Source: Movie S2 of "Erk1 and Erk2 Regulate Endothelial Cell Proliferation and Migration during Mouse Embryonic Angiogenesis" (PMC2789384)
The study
The authors delete the kinases ERK1 and ERK2 in endothelial cells, in mouse embryos and in cultured primary cells, and study the effects on blood vessel development and cell behaviour.

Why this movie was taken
It is the double-knockout half of a scratch wound assay; Movie S1 is the control. Primary mouse aortic endothelial cells (Erk1-/-;Erk2fl/fl) were infected with a lentivirus carrying Cre, to delete Erk2, and eGFP. After 72 h of infection the cells were grown a further 24 h to confluence, treated with mitomycin C (which blocks cell division) and scratched with a 10 µl pipette tip. The single greyscale panel looks like fluorescence, probably the virus's GFP; the paper does not name the channel for this movie. If so, uninfected cells would be dark. Wounds were imaged live over 24 h; 73 frames would mean about 20 min per frame (inferred). No clock or scale bar is seen in the first and last frames.

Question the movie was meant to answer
How do endothelial cells lacking ERK1 and ERK2 behave at the edges of a scratch wound over time?

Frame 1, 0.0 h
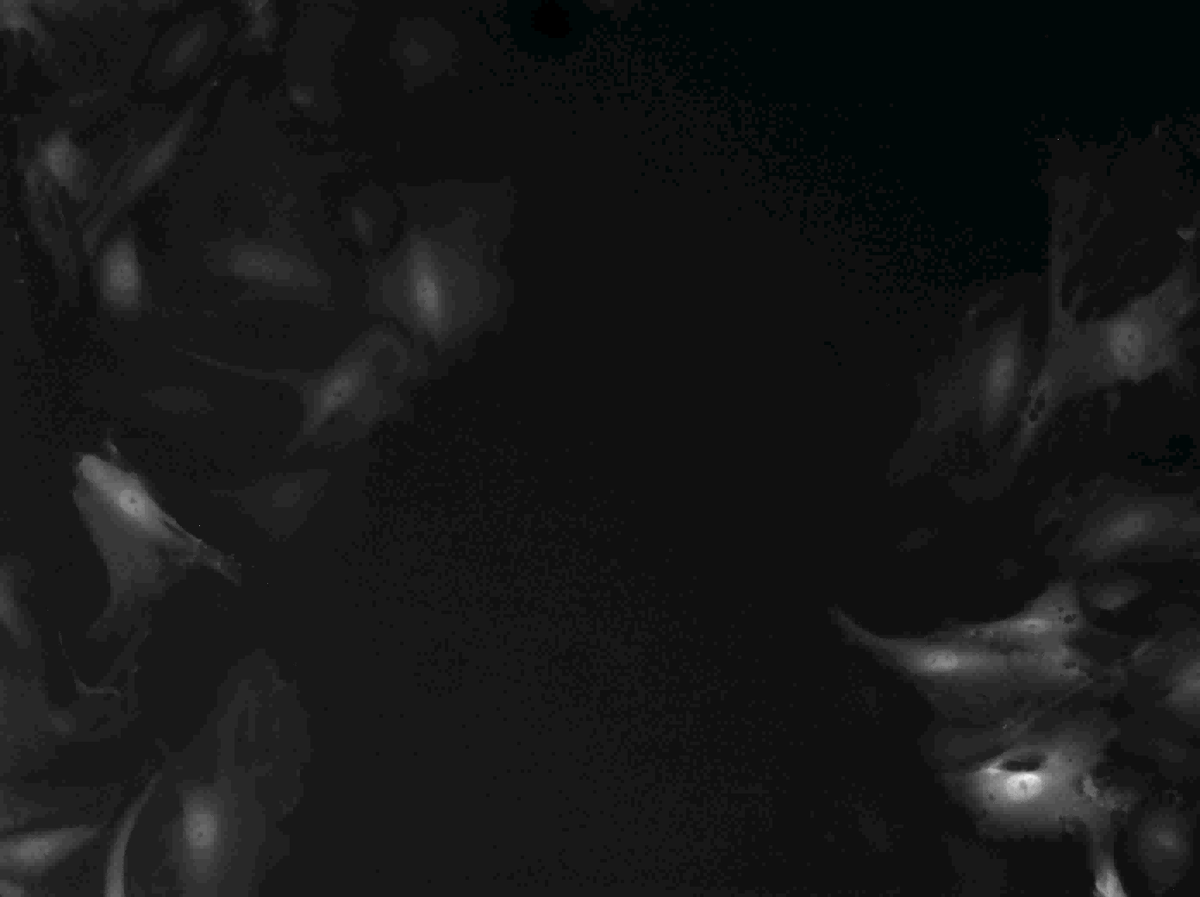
Two margins of an aortic endothelial sheet face each other across a fresh scratch, and the experiment asks whether these cells can repopulate it without ERK1 and ERK2. In normal endothelium, losing neighbours on one side frees an edge for actin-driven lamellipodia; new adhesions grip the substrate, actomyosin pulls the body forward and rear adhesions release. Growth-factor receptors and integrins activate ERK1/2, which in other cells promotes adhesion turnover, contractility and the expression of motility genes. Mitomycin C blocks division, so any closure must come mainly from migration and spreading.

The signal, probably GFP, fills cytoplasm and nucleus and looks strongest over the thick nuclear region, while thin lamellae are faint. Its uneven level between cells probably reflects viral dose as well as thickness. It marks infection, not loss of ERK2 protein, and uninfected cells could sit unseen in the gap.

The wound is open, with ragged margins and large, well-spread cells. One edge cell points a tapering process into the gap, while a cell on the opposite margin has a broad, thin skirt. These shapes could be early protrusions or remnants of scraping; a single frame cannot show which. Dark holes in some cells are probably vacuoles or gaps in thin cytoplasm.

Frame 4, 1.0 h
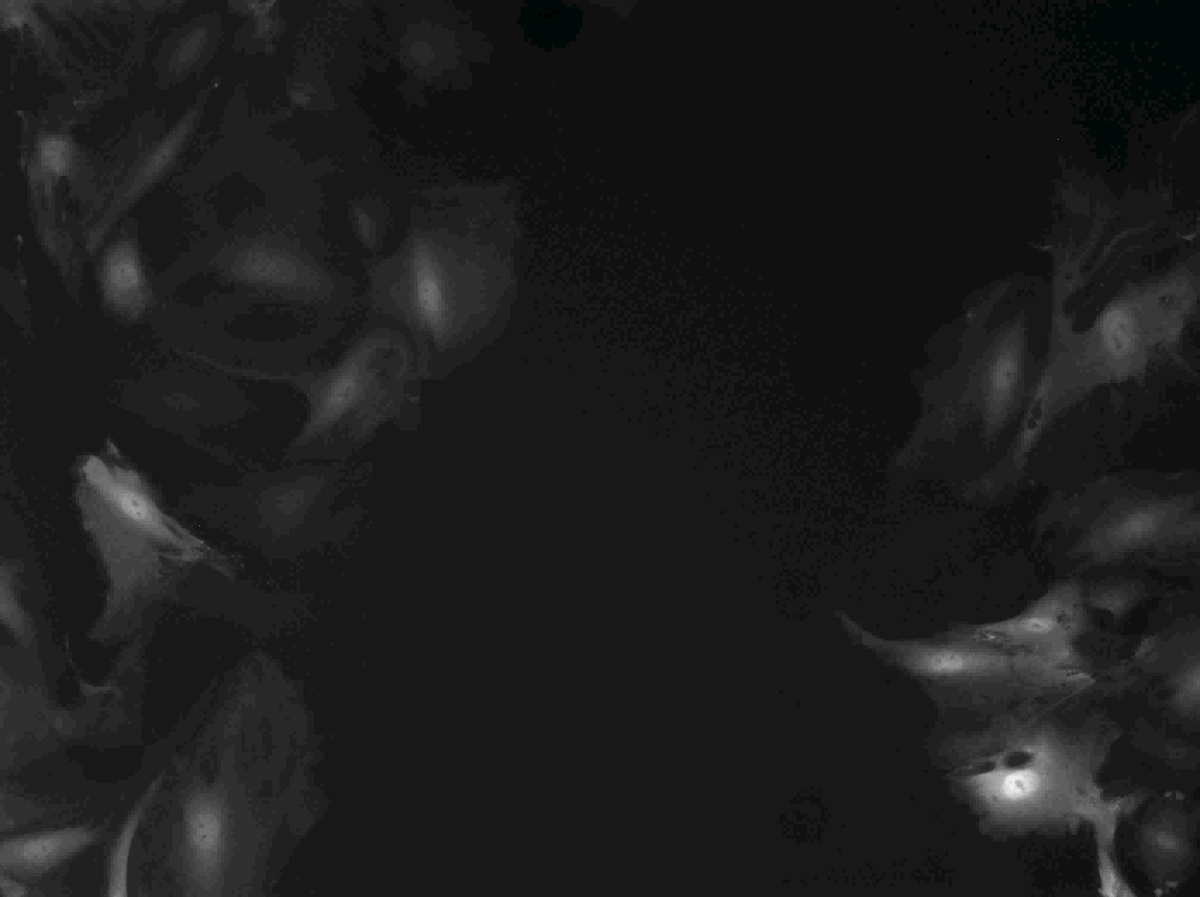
The wound-edge cells are remodelling their thin margins without yet carrying their bodies into the gap. Nuclei on both sides have barely moved, and the tapering process has not lengthened, so it now looks more like an anchored extension or a remnant of scraping than an actively advancing front. The large cell low on the opposite margin does spread its skirt slightly further into the wound, probably by actin polymerization. Other faint margins are harder to judge because the whole field, background included, has brightened.

Cytoplasm is still shifting. Beside the brightest nucleus, a single dark hole has become two separated by a strand, which could be a vacuole dividing or cytoplasm bridging a gap. A cell above it on the same side has drawn its thin sheet into curved strands, suggesting partial retraction. So these cells can still change shape. Wounded endothelium often lags before moving, so an hour of little advance cannot yet be blamed on ERK loss.

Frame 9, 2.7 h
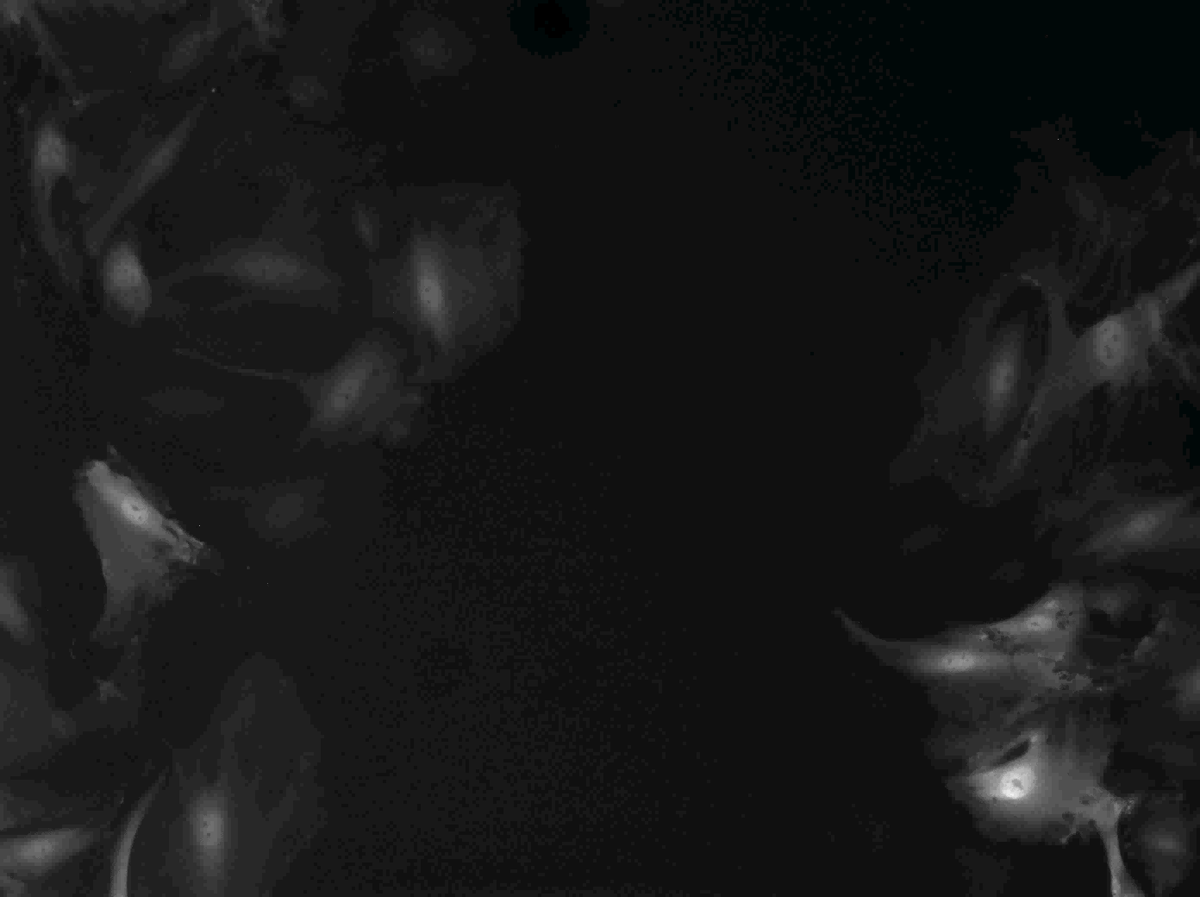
High on the margin with the tapering process, cells now push a thin sheet into the wound. At 1.3 h a faint lobe bulges from the wound-facing strand of a second-row cell; by 2.0 h it has filled the notch above the edge cell in front, and its front has gained more than a nuclear width. Actin-driven lamellipodial spreading on the newly bared substrate is the likely cause, so protrusion is not abolished in these presumed double-knockout cells. The same second-row cell narrows the side facing away from the gap into a stalk, and its nucleus shifts slightly toward the wound, which fits a front and rear beginning to separate.

Elsewhere the gap is about as wide as before. The tapering process has neither lengthened nor withdrawn, which fits a stable, adherent extension, while the nucleus behind it slips a little away from the wound. Across the gap, the fan-shaped cell shortens its trailing strands, probably by local actomyosin contraction with release of some adhesions. The paired holes beside the brightest nucleus now form mainly one slit, so that cytoplasm is still remodelling.

Very faint patches between labelled cells at the margin may be weakly expressing cells; the darker background makes them easier to see, so they are not clear evidence of advance.

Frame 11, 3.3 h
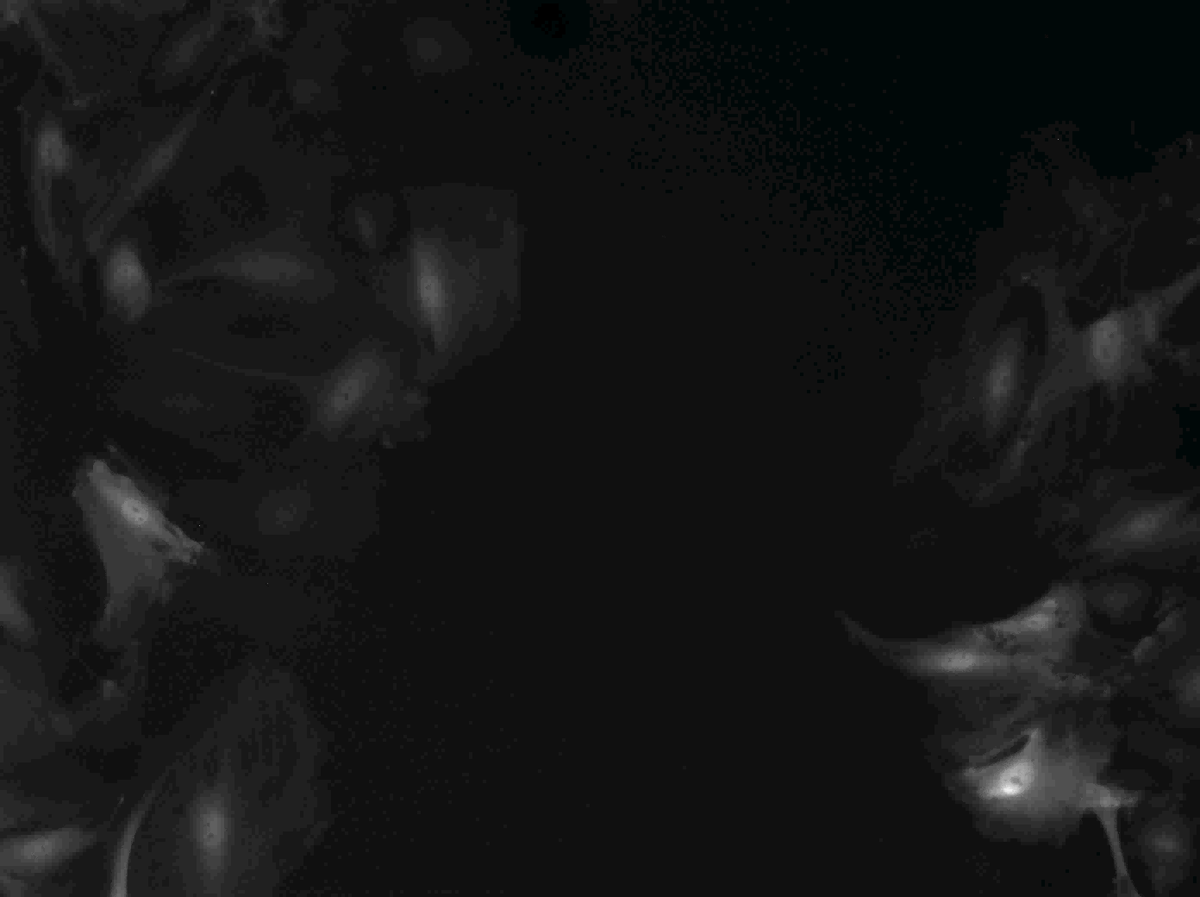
The thin sheet high on the margin with the tapering process keeps its gain and edges forward, while the brighter edge cells reshape without advancing. Its front stands out against the darker gap as an oblique border well ahead of where that margin began. Lower on this margin, and along most of the opposite one, outer borders stay almost where they were and the tapering process keeps its length.

The most vigorous reshaping is in the cell with the brightest nucleus. The slit beside the nucleus stretches into a longer, thinner crescent, and the dark holes toward the cell's rear become less distinct as the stalk there narrows. Tension along the cell, probably from actomyosin, could draw out the slit and thin the stalk while cytoplasm flows into the holes. A small focus change may also soften the holes, since the whole field looks dimmer and blurrier.

The large cell low on the opposite margin now shows streaks through its skirt, possibly actin bundles or folds in thin cytoplasm, but its edge gains very little. In the wild-type control recording, the gap has already lost roughly 15 to 35% of its width by about 3 h. Directed movement here is therefore local and late by comparison, although the control's cells look smaller and neither recording carries a scale.

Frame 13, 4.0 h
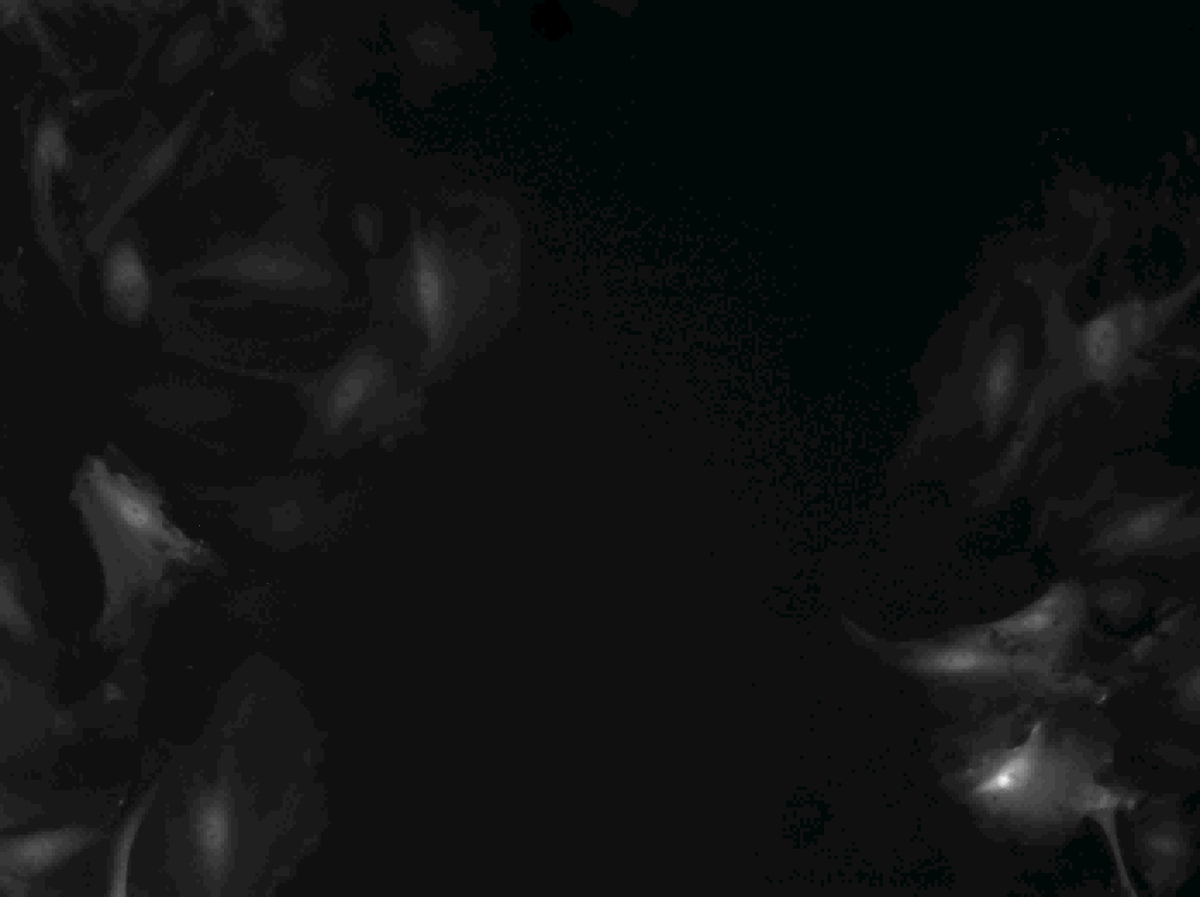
The cell with the brightest nucleus pulls its cytoplasm into a more compact mass, while higher on the same margin the thin sheet is still creeping into the wound. The slit beside the nucleus first shortens toward one end and then disappears, leaving a concave edge strung between two pointed corners. Its brightest signal also concentrates into a smaller spot, and the dark nucleolus-like spot is no longer distinct, which fits a cell body thickening as it contracts. The slit's thin outer rim probably retracted, or cytoplasm filled the gap. Either fits a gap in thin cytoplasm better than a stable vacuole. Tension between adhesions would explain the concave edge, so this cell probably still contracts and grips without ERK1/2.

The neighbouring tapering process keeps its length, and nuclei bordering the wound shift very little in these 40 minutes. The darker gap outlines the faint sheet clearly: its front has gained roughly two nuclear widths since the start, so this is spreading rather than a brightness effect. By four hours the margin has advanced in this one stretch, but most of the wound is as wide as before.

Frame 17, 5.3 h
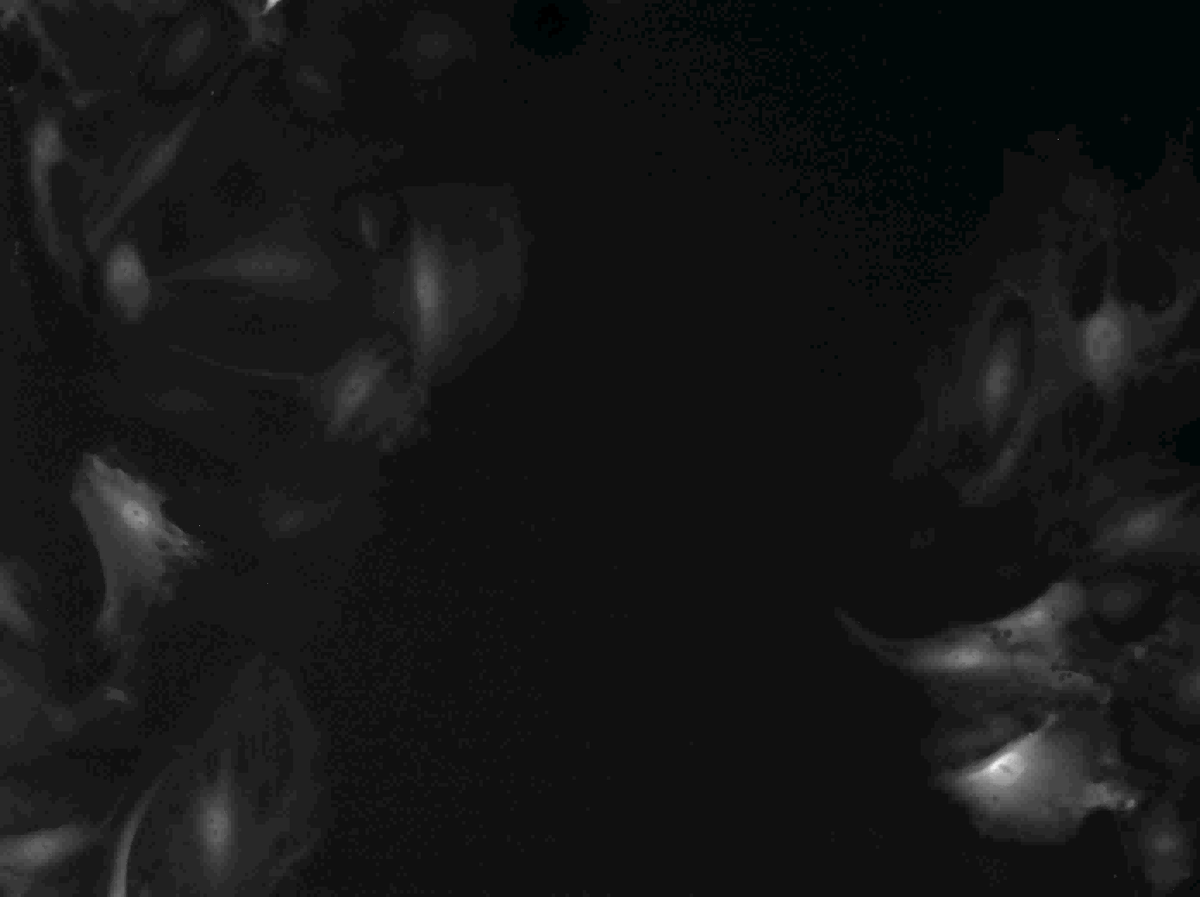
The cell with the brightest nucleus releases its rear. The stalk trailing away from the wound is down to a faint thread by 4.3 h and gone by 4.7 h. Loss of the last rear adhesions, followed by elastic recoil and actomyosin contraction, would do this within tens of minutes, so tail detachment is possible in a cell presumed to lack ERK1/2. The freed cytoplasm probably feeds the body, which looks broader and rounder, while the concave edge beside the nucleus straightens, suggesting that it fills in or that tension there eases.

The nucleus regains its outline and dark spots, so the compaction at 4.0 h was transient or partly a focus effect. It barely moves toward the wound, making this retraction rather than a completed migration step.

Higher on this margin, the thin sheet keeps its new ground and creeps slightly further, so protrusion there continues while its neighbour only contracts. The tapering process holds its tip. Across the wound, one edge nucleus inches toward the gap, but its margin hardly follows; the apparent filling of other faint skirts is mostly the brighter field. At 5.3 h the gap is narrower only in the upper stretch of that one margin.

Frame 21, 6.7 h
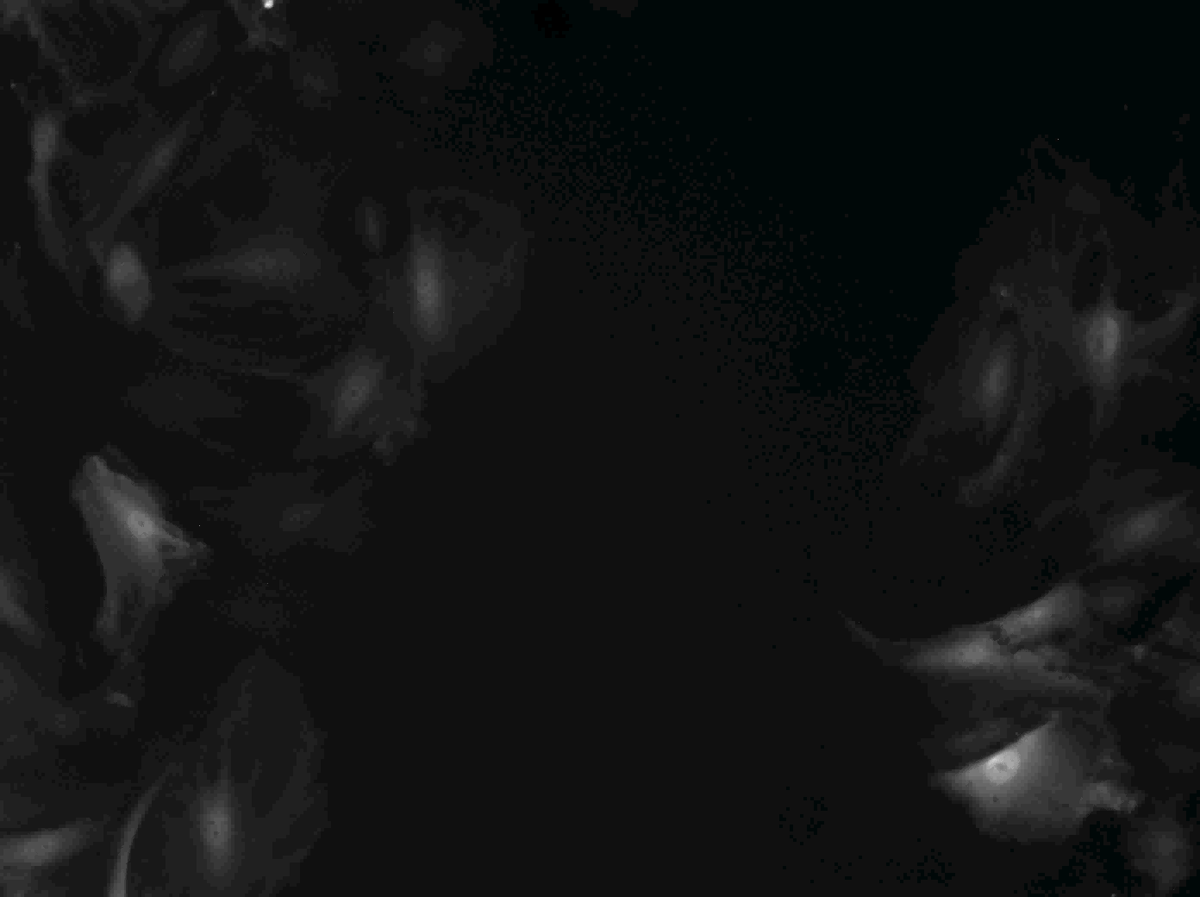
The cell that released its rear now seems to settle into a new shape instead of starting another step toward the gap. The bright ridge of cytoplasm squeezed beside its nucleus softens by 6.0 h, and the nucleus stands out as a rounder disc with dark spots, without clear net movement. Cytoplasm probably spreads and flattens as contraction eases, although focus could contribute. Its edge stays straight between the corners, so it is probably still anchored and under some tension.

In the neighbouring cell with the tapering process, rounded dark holes give way to a jagged cleft behind the nucleus. Vacuoles may be rearranging, or a border between two overlapping cells may be opening. The process looks thinner at its tip, but the field has dimmed, so withdrawal is uncertain. This cell's nucleus has slipped back from the wound by about half its length since the start, so its body moves the wrong way behind a fixed tip.

Across the wound, the second-row fan-shaped cell gathers its fringe of short spikes into fewer points, probably by local retraction. The thin sheet high on the tapering cell's margin holds its earlier gain without adding much, so between 5.3 and 6.7 h remodelling brings little further closure.

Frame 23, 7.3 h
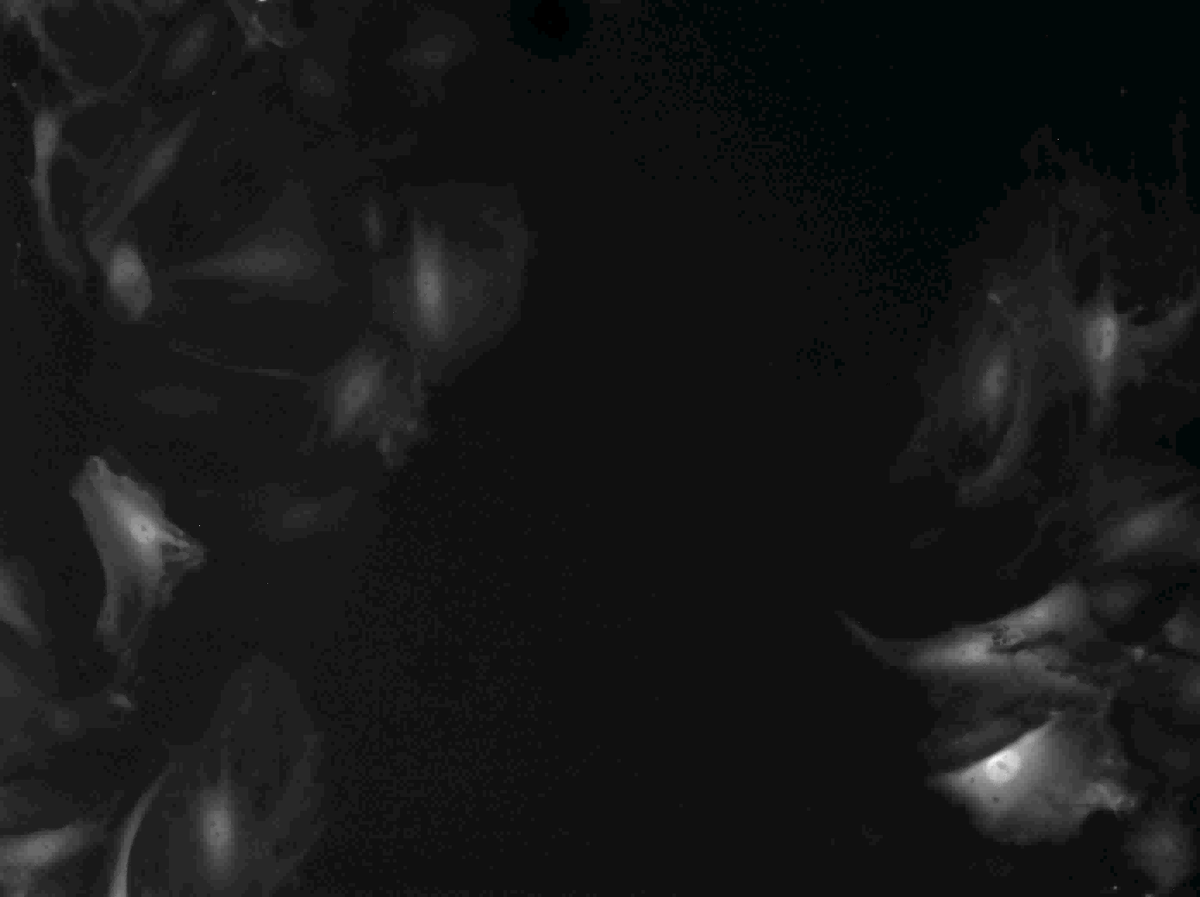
The edge cells are mostly holding their shape, and neither margin gains ground on the gap in these 40 minutes. The tapering process still reaches the same point in the brighter frame at 7.3 h, so its thinner look at 6.7 h was dimming rather than withdrawal. Its tip is probably held by lasting adhesions, without enough net protrusion beyond them to pull the body forward.

In that cell, the end of the cleft nearest the nucleus now resolves into a cluster of small dark pockets. This favours vacuoles or a patchy, thinned sheet at that end, although the rest of the cleft could still be a border between overlapping cells.

The cell that released its rear keeps its straight edge and its nucleus in place, with no new tail or leading lamella, so tail detachment has not started a migration cycle. A normal lag no longer explains this: by about 7 h the wild-type control recording has lost between a third and more than half of its gap width. Poor migration is therefore likely, although one pair of recordings, with different cell sizes, cannot by itself prove that ERK loss is the cause.

